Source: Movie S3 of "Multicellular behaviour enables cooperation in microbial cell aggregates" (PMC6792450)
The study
The authors combine an agent-based model with experiments on two alginate-degrading strains of the marine bacterium Vibrio splendidus, 12B01 (weak secretor of alginate lyase) and 13B01 (strong secretor). They ask how aggregate structure and cell behaviour relate to access to the polymer and its breakdown products.

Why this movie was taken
It is part of the time-lapse imaging of single aggregates of 12B01 at a fixed cross section. Cells were grown in shaken flasks at 25°C in minimal medium with about 0.07% low-viscosity alginate; subsamples were placed in 96-well plates and stained with SYTO9, a DNA dye (green, marks the bacterial cells). One panel, one aggregate, fluorescence microscopy (probably confocal, 40x objective). There are 48 frames and no printed clock or scale bar. Playback is stated to be twice real time; the frame interval is not stated for this file (a related figure analysis used five frames per 500 ms). The exact age of this aggregate is not stated.

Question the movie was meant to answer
Do cells within a 12B01 aggregate change position over time, and if so, where and how?

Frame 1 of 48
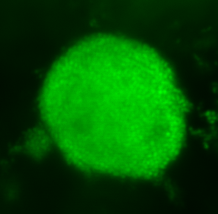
Vibrio splendidus 12B01 lives here as a crowd that feeds on alginate, a polymer too large to import. In alginate degraders generally, secreted or surface-associated lyases cut the chains into oligomers that cells take up, and those oligomers can also diffuse to neighbours. Because 12B01 secretes little lyase, crowding probably helps cells capture products that a lone cell would lose. The cost is that packed cells may deplete substrate and oxygen before these reach the centre. Mixing between rim and core would share out that access. Vibrios can swim with flagella, so the movie asks whether cells inside stay fixed or move.

At this moment the aggregate is a mature-looking, compact, rounded mass, with SYTO9-stained DNA filling the whole section rather than forming a shell around a hollow. Cells pack as distinct grains along the rim, especially on one flank, where the edge is ragged. The interior is smoother, with two dimmer patches that may hold fewer cells or take up less dye. The smoothness could mean that cells move during exposure, but light scattering in a thick cluster would look similar. A smaller cluster abuts the aggregate, and loose cells and short clumps lie outside, perhaps joining or leaving. One frame cannot show motion.

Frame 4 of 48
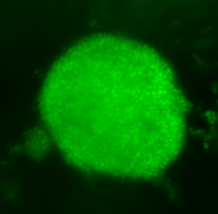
The cells in the aggregate's interior are rearranging while those at the rim hold their places. The fine grain of SYTO9-stained cells inside is redrawn from frame to frame. The dim patch nearest the ragged flank breaks up and a similar one lies slightly deeper by now, while the opposite patch spreads and loses its shape. Along that flank, bright cells keep the same spots, and the outline, the abutting cluster and the outside clumps also stay put. Stage drift or bulk flow would have moved these too, and noise alone would not reshape whole patches.

This strengthens the earlier idea that motion smooths the interior, and it makes the patches look like transient dips in cell density, not permanent gaps. If frames are about 0.1 s apart, as in the related analysis, growth is far too slow to explain this. Flagellar swimming within a crowd held in by a jammed or sticky outer layer is probable, though Brownian jostling of loosely packed cells remains possible. Movement between core and rim is not yet visible.

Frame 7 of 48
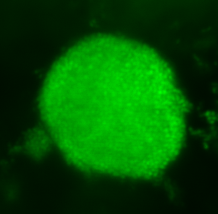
The inner cells keep moving, and the layer that holds still is a distinct band running all the way round the aggregate, not only along the ragged flank. It takes up about a fifth of the radius and is deepest at the ragged flank and on the side opposite. The change from held to moving cells takes only about one to two cell widths. Just inside the ragged flank, a short row of bright cells at first reaches inward. Its outermost members hold their places throughout, while the inner ones lose their places by now. Cells at this inner margin are therefore probably held only weakly, for a few frames, and then slip into the moving crowd or out of the section. No single cell can be followed across, so exchange with the rim remains a guess.

Deeper in, the dim patch beside that flank persists briefly and then fills, while the opposite dim area shifts and changes shape without a steady direction. This supports transient density dips over one-way streaming. If frames are about 0.1 s apart, refilling a patch several cells wide favours swimming over Brownian jostling, since crowding should slow passive diffusion. Such stirring could share oligomers and oxygen among the inner cells, though nothing here measures either.

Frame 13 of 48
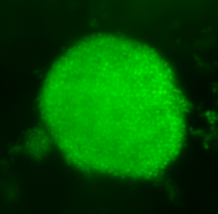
The interior of the aggregate is in steady turnover, and the clearest gaps now open just inside the held layer. Next to the ragged flank, a dip several cells wide lasts from about frame 7 to frame 11 and then mostly fills. Another opens about a quarter turn round the margin by frame 9, shifts along it and is still there now, and a fainter one is starting on the side away from the ragged flank. The population neither spreads, compacts nor drifts, and the rim cells, outline and abutting cluster hold still. Dips that open and close without a common direction fit many cells swimming independently, or in small short-lived groups, better than one circulating flow.

Just inside the ragged flank, a row of bright cells reaches inward again, and a dim spot beside it keeps returning to nearly the same place. My earlier reading of the dips as purely random now looks too simple; fixed neighbours may shape local packing there. The returning row could be the same cells rocking through the focal plane on loose attachments, or new cells lodging at the margin.

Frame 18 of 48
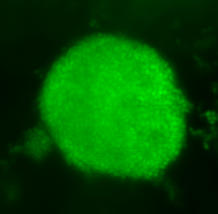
The inner cells keep reshuffling while the rim contains them, and the packing dips are clearest where the moving crowd meets the held cells. Just inside the ragged flank, a small dim spot appears, lasts a few frames and fades, with a vaguer one slightly deeper by now. A second dip further along that margin opens, partly fills and deepens again. With dips at more than one site, fixed neighbours at a single spot no longer suffice; probably cells slow along the whole margin, so gaps there outlive those in the core. Deeper in, broad, faint dim areas shift without a shared direction, perhaps because faster cells blur within each exposure, though scattering would also soften detail.

Bright rim cells keep their spots and the outline does not bulge, so if the inner cells are swimming, the rim withstands their pushing. Adhesins or matrix probably bind it, but neither is labelled. No cell is seen crossing out.

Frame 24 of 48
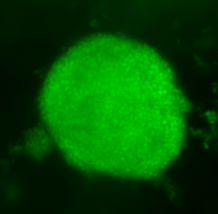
Inner cells keep moving against a held rim, and one cell, or a tight pair, now seems to stop briefly at the boundary between them. Just inside the ragged flank, a notably bright spot appears by frame 20, keeps its place for about three frames, fades by frame 23, and a fainter one is back at the same place by now. Its neighbours closer to the edge stay put. A mobile cell lodging and slipping free would fit, but the return makes an attached cell rocking through the focal plane just as likely. Around it, cells crowd more densely for several frames.

The largest gap of this interval opens far from there, just inside the rim on the side away from the flank: it is deepest in frame 20, about five cells wide, and has partly filled by frames 22 and 23. The second dip by the flank fills by about frame 21 and reopens by now. Gaps thus form at several places along the margin and close at different rates. The core on the side away from the flank also stays broadly dimmer throughout, which probably reflects scattering or steadily lower packing more than moving cells. Swimming is still the likeliest source of the stirring.

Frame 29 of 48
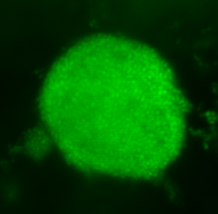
The inner cells keep redistributing within a held rim, and the core's packing shifts over just a few frames. The side of the core away from the ragged flank stays dimmer throughout; that difference, about 8%, changes by only about 1% here, while smaller dips within it are redrawn. The steady part therefore probably reflects scattering or lasting lower packing, and only the shifting dips report cells moving.

Around the margin from the ragged flank, a small dip is deepest at about frame 25 and is still faintly there now, while core texture around it is redrawn. Some gaps at the boundary therefore do outlast their surroundings, perhaps because slow or attached neighbours refill them less readily, though this holds at some sites only.

A bright pair in the ragged flank keeps its place throughout, so local anchoring survives the agitation. Independent swimming remains the likeliest driver, but no cell can be traced between core and rim.

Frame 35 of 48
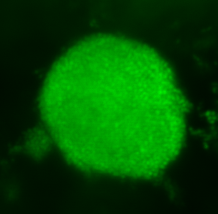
The inner cells still move without a common direction, but they are now rearranging more slowly than at the start. The fine grain of the core carries over from one frame to the next clearly better (correlation about 0.56, against 0.37 in the first frames), while the rim's texture and the extent of the held layer are unchanged. A shift of the focal plane would have altered the rim too, so the cells themselves probably move less. Oxygen shortage or light stress could do this, but neither is measured.

The dip around the margin from the ragged flank fades by about frame 31 and has filled by now, so cells there are slow to refill a gap but not permanently kept out. Just inside the ragged flank, a dim spot opens in frame 31, partly fills, and is clear again in frame 34 at nearly the same place. Anchored neighbours may shape a local pocket there; a tethered cell rocking through the focal plane could look the same.

In the core away from that flank, a small, deeper dip forms from about frame 31 and is still there now. The bright pair in the flank and the outline hold. Swimming remains the probable driver, with exchange across the rim still unseen.

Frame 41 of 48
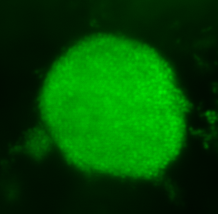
The inner cells are still mixing locally while the attached rim keeps its shape, but local arrangements now last longer. In the core away from the ragged flank, the small deep dip persists after frame 35, is strongest around frame 37 and is shallower by now. By frames 38 and 39 dimness has also reached outward toward the opposite margin, and part of it is still there now. Denser patches last too: one just inside the rim on that side from about frame 36 to now, and one beside the ragged flank from about frame 37. None of these travels in one direction, which again argues against a single circulating flow.

Not every inner cell seems equally mobile. Near the middle, a small bright spot appears in frame 35 and stays at nearly the same place through every frame to now, whereas most bright spots in the early core lasted only a frame or two. It is probably a slow or briefly jammed cell. Together with the grain of the core, which keeps changing less from frame to frame, this suggests that the crowd is losing mobility.

Just inside the ragged flank, small gaps change from frame to frame, while the bright pair holds. Swimming against a bound rim remains the best explanation, but flagella and matrix are unlabelled, and no cell is seen crossing the rim.

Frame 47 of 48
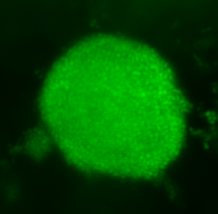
The inner cells are still rearranging near the end of the movie, but more slowly than at any earlier time, while nothing disperses. The grain of the core now carries over between frames with a correlation of about 0.64, against 0.37 in the first frames, so the moving crowd is losing mobility without having stopped. The dim area near the opposite margin loses its form by about frame 43, so cells still refill gaps, but the small dip deeper in is distinct again in frames 45 and 46 and only slightly shallower by now, at the place it has held for many frames.

The middle bright spot no longer stands out, so if it was a slow or jammed cell, its stop was temporary. Just inside the ragged flank, denser packing lasts from about frame 41 to 46, and a short bright streak and a spot deeper in hold their places in frames 46 and 47, probably cells briefly lodged, with the streak perhaps a rod lying in the plane.

The bright pair, outline and abutting cluster hold, and the held layer has not thickened, so the slowing is in the crowd itself and not a rim growing inward. Flagellar swimming is the probable driver, but neither exchange across the rim nor any feeding benefit is shown.

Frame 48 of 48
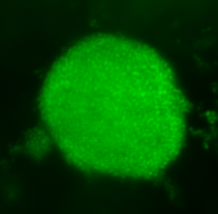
The inner cells barely shift in this last step, and the held cells stay put. Most of the core's fine grain carries over between the two frames (correlation about 0.7, the highest of any step), and detector noise is too small to explain what does change, so some cells are still moving. Just inside the ragged flank, the streak, the bright spot deeper in and a short row nearer the edge all keep their places. The streak looks slightly shorter, perhaps a lodged rod tilting on its attachment. Cells that hold their place among moving ones fit brief attachment or jamming inside an otherwise narrow boundary.

No cell was followed, so the movie shows rapid local rearrangement that slows, not transport across the core. Swimming remains the probable driver; cells with disabled flagella would test it. Whether this stirring improves access to oligomers or oxygen remains a guess.

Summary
Vibrio splendidus 12B01 secretes little alginate lyase (PMC10119383), so crowding probably helps its cells capture oligomers that a lone cell would lose. Packing may also starve the centre of substrate or oxygen, which makes movement inside the aggregate matter. Here a mobile interior, about 60% of the section, sits within a fixed layer that runs all the way round and takes up about a fifth of the radius. From frames 1 to 4 the inner SYTO9-stained cells already rearrange while rim cells hold. Dips in packing, up to about five cells wide, open, shift and mostly fill within a few frames, without a common direction. Some bright cells stop just inside the ragged flank (frames 20–22), and some gaps at the margin last longer (about frames 24–30). From about the middle of the movie the interior slows: its grain carries over between frames with a correlation of about 0.4 early and 0.65–0.7 at the end, and a small deep dip lasts from about frame 31 to 48. The fixed layer neither thickens nor changes. If frames are 0.1 s apart, the whole movie covers about 5 s, too short for growth to matter. Flagellar swimming within a crowd bound at its edge is the probable cause, but flagella, matrix and nutrients are not visible.

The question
Yes, cells within this 12B01 aggregate very probably change position, in the interior, while the rim cells stay put. The movie answers "where" clearly and "how" only partly. Interior movement is fastest in about the first 13 frames, where dim patches several cells wide are redrawn, and slows later without stopping. The rim's unchanged texture, the bright pair in the ragged flank and the outline rule out stage drift and make a focus shift unlikely. The change from held to moving cells takes only one to two cell widths. Movement looks local and undirected, with intermittent holding at the margin. No cell was followed, so speed, path length, core–rim exchange and swimming itself remain unproven. One section of one aggregate cannot show how general this is.

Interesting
1. Packing dips span several cells, then fill. Moving cells may generate collective density fluctuations, or turn together and change their signal. Fairly sure the dips are real, since they vary about four times more than the fixed layer does, but unsure of cause. Test: image faster in several planes, comparing flagellar mutants and fixed aggregates.

2. The interior loses mobility during the movie. Excitation light may harm the stained cells, oxygen may run low (in confined E. coli suspensions, cells in the oxygen-free core stop swimming, PMC12541401), or cells may be attaching to one another. The study's movie of a hollow 12B01 aggregate shows no such slowing in its interior, so imaging does not always cause it. Confident in the slowing, not its cause. Test: vary light dose and oxygen, and image again after a dark pause.

3. Clumps outside and the abutting cluster stay still from frame 1 to 48. The cluster is hardly wider than the held layer is thick, so it may simply have no loose interior, or these cells may be stuck to the well. Motility may depend on aggregate size or internal state. Confident in the stillness, not its meaning. Test: compare aggregates of different sizes and ages, with a flagellar gene reporter.

